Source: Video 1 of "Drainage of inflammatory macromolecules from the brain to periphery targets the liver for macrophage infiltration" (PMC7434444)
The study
The authors microinject bacterial lipopolysaccharide (LPS), an immune activator, into the brain tectum of living zebrafish larvae at 4 days post-fertilization, and ask whether macrophages in peripheral organs respond.

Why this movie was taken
It is part of the basic description of macrophage behaviour in the liver region, about 10 h after brain-LPS injection. The larva is double transgenic: mpeg1:GFP labels macrophages (green) and fabp10a:DsRed labels liver hepatocytes (red). A red fluorescent dextran tracer was used for the brain injection; it is filtered by the pronephros, which therefore also appears in the red channel. Left panel: merged channels. Right panel: GFP alone in grayscale. A single confocal z-plane is shown (40x objective); the caption gives one z-stack every 1 min 15 s for about 1 h, and the printed clock (h:mm:ss) runs from 0:00:00 to 1:16:43. The dotted line marks the liver area and arrows mark macrophages, at least in the first frame. Scale bar 20 µm.

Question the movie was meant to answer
Where are macrophages relative to the liver, and how do their positions and shapes change, if at all, during the recording?

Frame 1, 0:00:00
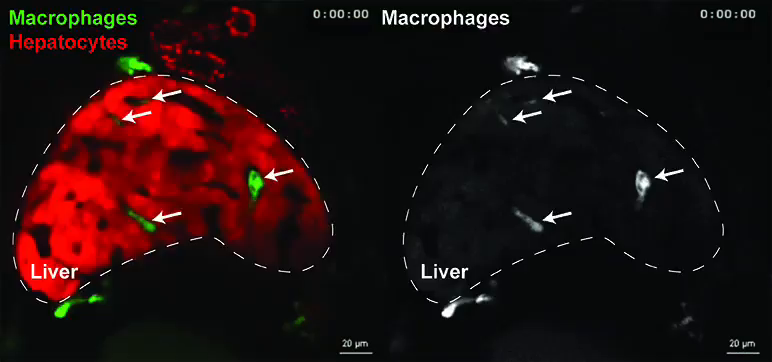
The larval liver is a mass of hepatocytes threaded by blood sinusoids, and macrophages can patrol or settle there, clearing debris and microbes and responding to inflammatory signals. About 10 h earlier LPS was placed in the brain tectum, so the experiment asks whether an immune challenge in the brain reaches macrophages in this distant organ, perhaps through circulating LPS or cytokines, or through nerves. Without an uninjected larva here, this movie can show only how the macrophages behave, not whether LPS brought them.

At the start, macrophages occupy both the liver and its borders. Fabp10a:DsRed fills the hepatocytes, leaving unlabelled gaps that are probably sinusoids in part, with smaller ones perhaps nuclei or vacuoles. Four mpeg1:GFP signals are marked inside the liver: a stout cell with unlabelled hollows, possibly phagocytic vacuoles; a slender cell wedged among hepatocytes; and two faint slivers lying in or beside gaps, probably parts of cells mostly outside this optical plane. A bright macrophage lies against the liver edge near the dextran-labelled pronephric tubules, and another stretches between two swellings just beyond the opposite tip. Such elongated shapes suit cells squeezing through tissue, but one frame cannot separate migrating from stationary cells.

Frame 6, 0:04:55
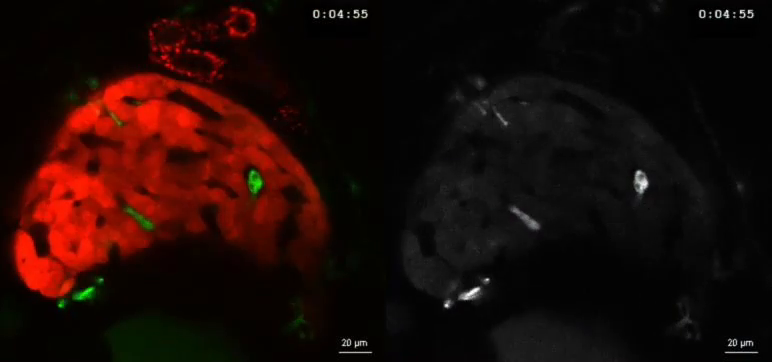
Macrophages outside the liver are remodelling within minutes, while the two prominent ones inside hold their places. The macrophage near the pronephric tubules condenses to a small bright part by 1:14 and is gone from this plane by about 3:41. It probably crawled or withdrew to another depth, since death or GFP loss would be unlikely so fast. Faint GFP signals then appear farther along the same liver edge at 4:55, but they could be this cell returning or its neighbours.

At the opposite tip, the stretched macrophage gathers its bulk between its former swellings, leaving small remnants at its ends, as expected if actomyosin contraction moves cell contents along a narrow process.

Within the liver, the slender cell barely changes. The stout cell keeps its hollows but pulls in its tail, so staying put does not mean inactivity. One faint sliver near the edge brightens and lengthens between hepatocytes, either extending a process or sliding into the plane.

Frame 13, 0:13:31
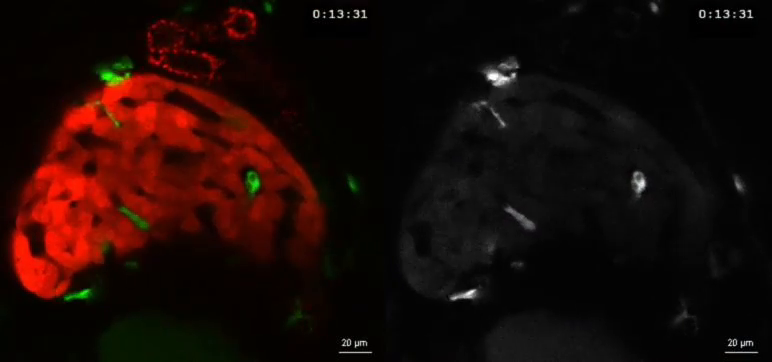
Macrophages around the liver keep probing and changing shape, while those among the hepatocytes remain anchored. Along the edge near the pronephric tubules, one of the faint signals condenses into a compact bright knob by 7:21, which raises an arched process by 9:50. The knob is gone at 12:17, when a broad, ruffled macrophage appears nearer the tubules and then enlarges. A jump of roughly 30 µm in about 75 s is too fast for ordinary macrophage crawling, and a faint patch already marks the new position at 11:03. More likely a cell body lying at another depth spread into this plane, and the knob was its retracting end or another cell.

At the liver tip, the macrophage reabsorbs its end remnants, extends a side branch by 7:21–8:36, then loses it by 12:17, consistent with brief exploratory protrusion.

Inside, the thin sliver gains a bent arm that follows hepatocyte borders to the liver surface. At 9:50 alone, faint GFP bridges the margin between this arm and the knob, so one cell may briefly straddle the boundary, or two may touch; no cell body visibly crosses. The other sliver is gone from its gap by about 6:08. The slender and stout cells stay put, and the stout cell keeps one hollow while the one nearer its tail fills in, perhaps as a vacuole shrinks or leaves the plane.

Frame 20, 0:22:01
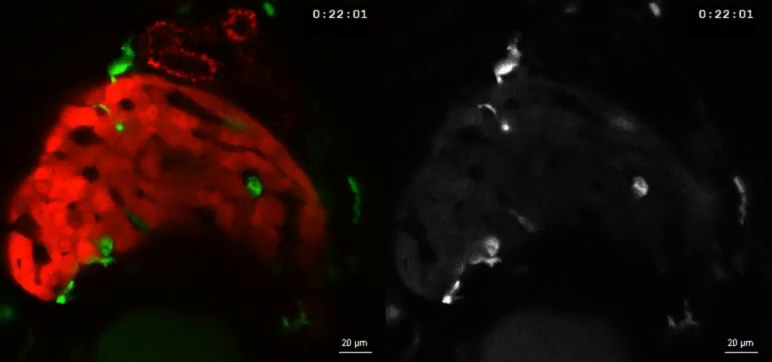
Macrophages at the liver surface keep reshaping, while those among the hepatocytes still hold their positions. On the concave edge, a macrophage in a notch between marginal hepatocytes brightens unevenly from 13:31, so it is probably moving or spreading into this plane. It starts a foot along the margin by 20:49. At 22:01 it shows a rounded body with a hollow, possibly a phagocytic vacuole, and faint GFP runs from its foot almost to a bright signal at the liver tip. Near the pronephric tubules, the broad macrophage narrows and points a thin end at the liver without visibly entering. Beyond the liver's far side, another stretches gradually to about 25 µm, suggesting polarization along a tissue boundary.

The last step needs caution: hepatocyte outlines and gaps also change between 20:49 and 22:01, so the tissue probably shifted relative to the focal plane. That could explain the slender cell's sudden dimming and the concave macrophage's larger outline. The tip signal may be the earlier tip macrophage returning, since it had shrunk to a speck by 18:24, or the far end of the concave cell. The sliver's inner end was already beading before this shift, consistent with cytoplasm gathering there. The stout cell remains anchored.

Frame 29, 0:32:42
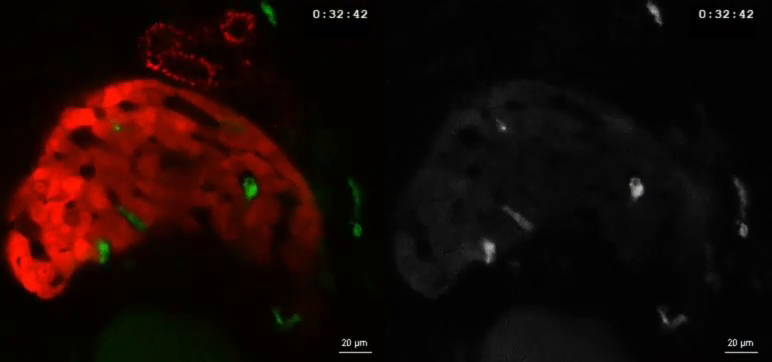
A macrophage at the liver surface now appears to migrate rather than only probe. The cell near the pronephric tubules swings parallel to the liver margin by 23:12, then spreads a broad, faint front along it while a brighter rear stays near the tubules until 29:09. By 30:20 only a compact part remains ahead, and by 32:42 none is in this plane. Its front advances roughly 25–30 µm in 8 min, a plausible crawling speed, probably driven by actin protrusion and rear contraction. It skirts the hepatocytes without visibly entering, then probably continues at another depth.

Inside, the slender cell regains its signal in the same place, supporting a focal shift as the cause of its earlier dimming. The stout cell stays anchored, its cytoplasm gathering beside a persistent hollow. The sliver's arm fades, leaving a shrinking bead, through retraction or loss from the plane.

On the concave edge, the macrophage loses its foot and becomes compact; the tip cell's signal fluctuates, then disappears. Beyond the far side, the stretched cell forms an end swelling.

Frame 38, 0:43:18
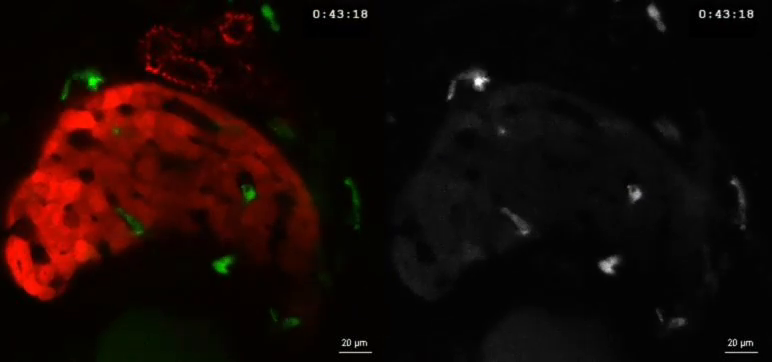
Macrophages around the liver keep entering, probing and leaving this plane, while those among the hepatocytes stay put. On the concave edge, the macrophage branches by 33:52 and a flat process lies along, perhaps over, the marginal hepatocytes at 35:03 and 38:35. Both moments coincide with focal shifts, so the process may already have lain at another depth. By 37:24 the body has gone, leaving a speck and an unlabelled gap in its notch; entry into the liver cannot be shown. A second macrophage appears in the concavity at 33:52, then drifts only about 5 µm and becomes notched. At 33:52 alone, a round GFP signal about 7 µm wide sits in a gap between hepatocytes, perhaps a cell carried through a sinusoid.

Near the pronephric tubules, a speck grows into a cell that spreads along the liver margin. Its bulk lies away from the tubules at 39:45, but by 43:18 a bright body sits nearer them, trailing a thin process. This may be the earlier migrating cell returning, so its movement looks more like back-and-forth patrol than steady travel.

Inside, the slender cell dims at the same focal shifts and recovers in line with an unlabelled gap, suggesting it occupies a sinusoid. Short processes show at its end nearest the concave margin. The stout cell keeps its hollow, and the sliver's bead persists.

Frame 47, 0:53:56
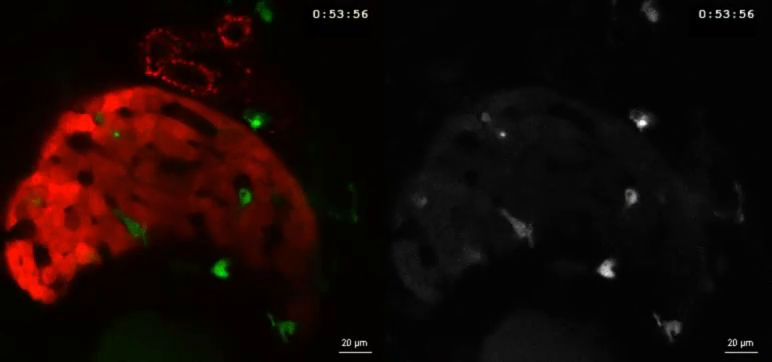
Macrophages along the liver surface repeatedly shift their bulk between protrusions. Near the pronephric tubules, the bright body empties into its thin process by 46:50, forks at 49:12, then condenses against the liver margin and is gone from this plane by 53:56. Faint GFP now fills a small, formerly unlabelled gap among nearby hepatocytes. The bead's earlier arm ran through about this place, so that arm may be extending again. The outer cell was last seen well away from the gap, and no passage is visible.

Farther along the same surface, a faint macrophage forms a bright, liver-facing end by 48:01. By 53:56 its bulk has gathered there, about 18 µm along the margin, consistent with polarized crawling. On the concave edge, a speck briefly spreads over marginal hepatocytes at 50:22 and then fades, but the slender cell dims at that same moment, so a focal shift may contribute.

Another macrophage signal appears among the hepatocytes near the liver tip: a bright spot at 48:01, then a weak patch again by 53:56. It flickers in and out, so it probably belongs to a cell mostly at another depth rather than a new arrival.

Inside, the slender cell recovers, and its end nearest the concave margin broadens and sprouts short processes. The stout cell still encloses its hollow. Both bodies remain anchored.

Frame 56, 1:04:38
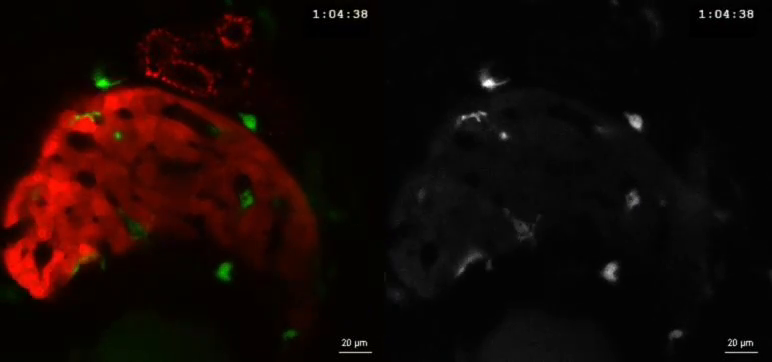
Macrophage processes now branch among the hepatocytes, so anchored cells can still survey their surroundings. Near the pronephric tubules, the GFP signal filling the small gap becomes thin, forked processes by 0:56:18, which lengthen from about 13 to 22 µm between marginal hepatocytes. A macrophage appears just outside at 0:57:30, reaches toward the liver by 1:01:04, then gathers into a bright body with a thin extension by 1:04:38. The outer cell and the inner processes stay separate in this plane, so entry remains unproven.

The slender cell extends a side arm from its end nearest the concave margin by 0:56:18. The arm forks by 0:59:52 and fades by 1:04:38, probably through actin-driven probing. A focal shift at 1:02:16 dims the cell body and reveals the flat process along the concave margin, so fading may be partly optical.

More macrophage signals now show inside the liver. The one near the tip brightens at 0:56:18, fades, and returns at the focal shift, as expected for a cell lying mostly at another depth. Another appears from about 0:58:41 at the end of an unlabelled gap, probably a sinusoid, beneath the convex surface. Just outside, the convex-surface macrophage elongates along the margin, then compacts against it. The stout cell stays put as its hollow becomes less regular.

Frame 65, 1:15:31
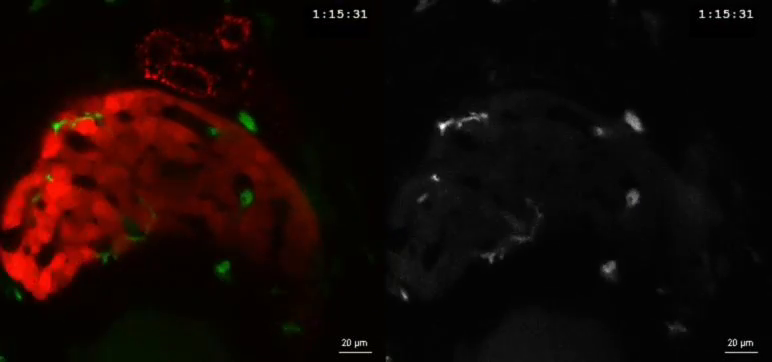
Macrophage arms inside the liver now reach farther between hepatocytes, and the system of arms near the pronephric tubules may belong to one cell. Its forked processes extend toward the outer liver margin from 1:08:16, spanning about 34 µm by the end. A fine GFP strand links them to the long-lived bead by 1:11:54. The bead then shrinks and vanishes while the marginal tip brightens by 1:14:19, as if cytoplasm drained from one arm into another. The outer macrophage condenses, briefly shows a crescent beside it at 1:10:42, and is gone by 1:14:19, with no visible link to these arms.

The slender cell's curved arm, at its end nearest the concave margin, is visible from 1:07:02, fades around 1:11:54 and returns, while its body holds its place. A short process beside that end stands out whenever the body dims, so the two probably lie at different depths. Along the concave margin, the flat process brightens at 1:05:50, fades, then shows branched at 1:15:31. Changed hepatocyte gaps mark focal shifts at both times, so these changes need not be cell movement.

A new small GFP signal appears among hepatocytes near the liver's outer surface from 1:11:54 and stays, above the earlier signal near the tip. It could be a process arriving in this plane or another cell. The stout cell remains anchored around its hollow.

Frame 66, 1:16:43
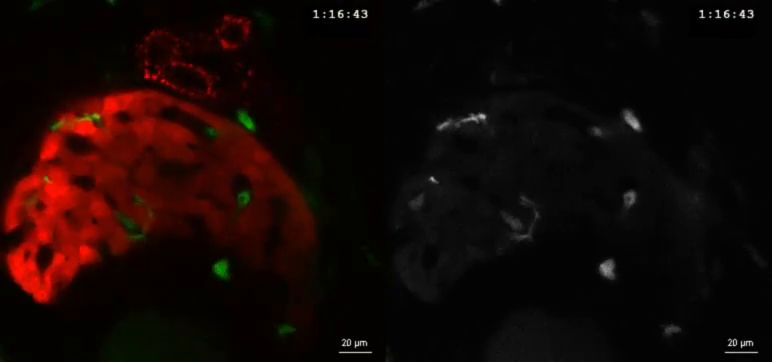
Macrophages inside the liver finish where they have been anchored, still holding arms among the hepatocytes. In this last minute the liver edges move only 1–3 µm and the hepatocyte gaps return to their pattern of 1:14:19, so the tissue has slipped back to its earlier plane, probably through gut or body movement. The slender cell's body therefore probably returns to the plane rather than regrowing, and its curved arm persists around neighbouring hepatocytes. The same return can explain why the tip macrophage and the process on the concave margin vanish together. The branched cell near the pronephric tubules keeps its span of about 34 µm. Its bright marginal tip dims even though the plane matches 1:14:19, so cytoplasm may be moving back along the arm. The stout cell keeps its hollow, and the macrophage in the concavity regains a compact outline. The later signals near the liver tip and beneath the convex surface remain visible.

Over the recording, macrophages inside the liver mostly stay put and probe, while those around it change shape more and sometimes appear to crawl along its surface. More GFP signals lie inside the liver at the end than at the start, but the plane itself has changed, so this is not evidence of recruitment. No entry is proven, and without a control these behaviours cannot be attributed to brain LPS.

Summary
Macrophages combine two modes of surveillance here: those among the hepatocytes hold their places and probe with processes, while those around the liver reshape and sometimes seem to crawl along its surface. At 0:00:00, four mpeg1:GFP signals lie inside the liver and others border it. By 0:13:31, a thin intrahepatic cell has a bent arm that reaches the margin, while the slender and stout cells keep their positions relative to the hepatocytes. Between 0:22:01 and 0:30:20, a macrophage near the pronephric tubules advances about 29 µm along the liver margin, then leaves the plane. At 0:43:18, a trailing macrophage lies there, perhaps the same cell. From 0:56:18, forked processes spread among marginal hepatocytes, reaching about 34 µm by the end, and the slender cell extends an arm that it still holds at 1:16:43. Other intrahepatic signals appear near the liver tip from 0:48:01 and beneath the convex surface from 0:58:41. These shapes probably reflect actin-driven protrusion and contraction. Repeated focal shifts (0:22:01, 0:35:03, 0:38:35, 0:50:22, 1:02:16, 1:05:50, 1:15:31) explain some appearances and losses in this single plane.

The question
The movie answers the question partly. Macrophages lie inside the liver, against its margin and in nearby tissue (0:00:00, 0:13:31, 0:43:18). The stout and slender cells remain inside throughout, apart from focal dimming, and change mainly in outline and arms (0:00:00 against 1:04:38 and 1:16:43). Outer macrophages elongate, branch, compact and sometimes move along the surface (0:22:01–0:30:20, 0:43:18–0:53:56). The extra GFP signals inside the liver late on do not show recruitment, because several flicker with focus and the hepatocyte pattern in the plane changes over the hour. No cell body is seen crossing the boundary. A faint strand bridges it once, at 0:09:50, and one plane cannot exclude entry. Without a matched uninjected or vehicle-injected larva, the movie cannot tell whether brain LPS affected any of this. In the study's movie of macrophages around the liver under normal conditions (Video 9), they also branch and reshape over about an hour, so shape change alone does not indicate a response.

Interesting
1. The stout macrophage begins with two hollows; one fills in within about 11 minutes and the other persists for most of the movie, as the cell becomes more compact beside an unlabelled gap. The hollows may be phagocytic vacuoles, and the gap a sinusoid. The hollows are clear, but their identity is uncertain. A lysosomal or acidic dye with an endothelial reporter would test both.

2. Intrahepatic macrophages extend arms between hepatocytes while their bodies stay put, as mouse Kupffer cells do when they scan with protrusions and contact hepatocytes from the sinusoid [PMC7527534]. The slender cell shows this with moderate confidence, given focal shifts. Whether the forked processes and vanished bead were one cell is only tentative, though a strand joins them before the bead disappears. Full z-stacks with a membrane-targeted macrophage reporter, in LPS- and vehicle-injected larvae, would show connections and whether LPS changes probing.

3. Outer macrophages repeatedly follow the liver margin without visible entry. The margin may guide or restrain them, though cells could enter above or below this plane. In mice, a separate set of macrophages lives just beneath the liver capsule and samples there [PMC7527534]; whether the surface cells here are comparable is unknown. I am moderately sure of surface movement and unsure of a barrier. Photoconverting single outer macrophages and tracking them in three dimensions would test this.

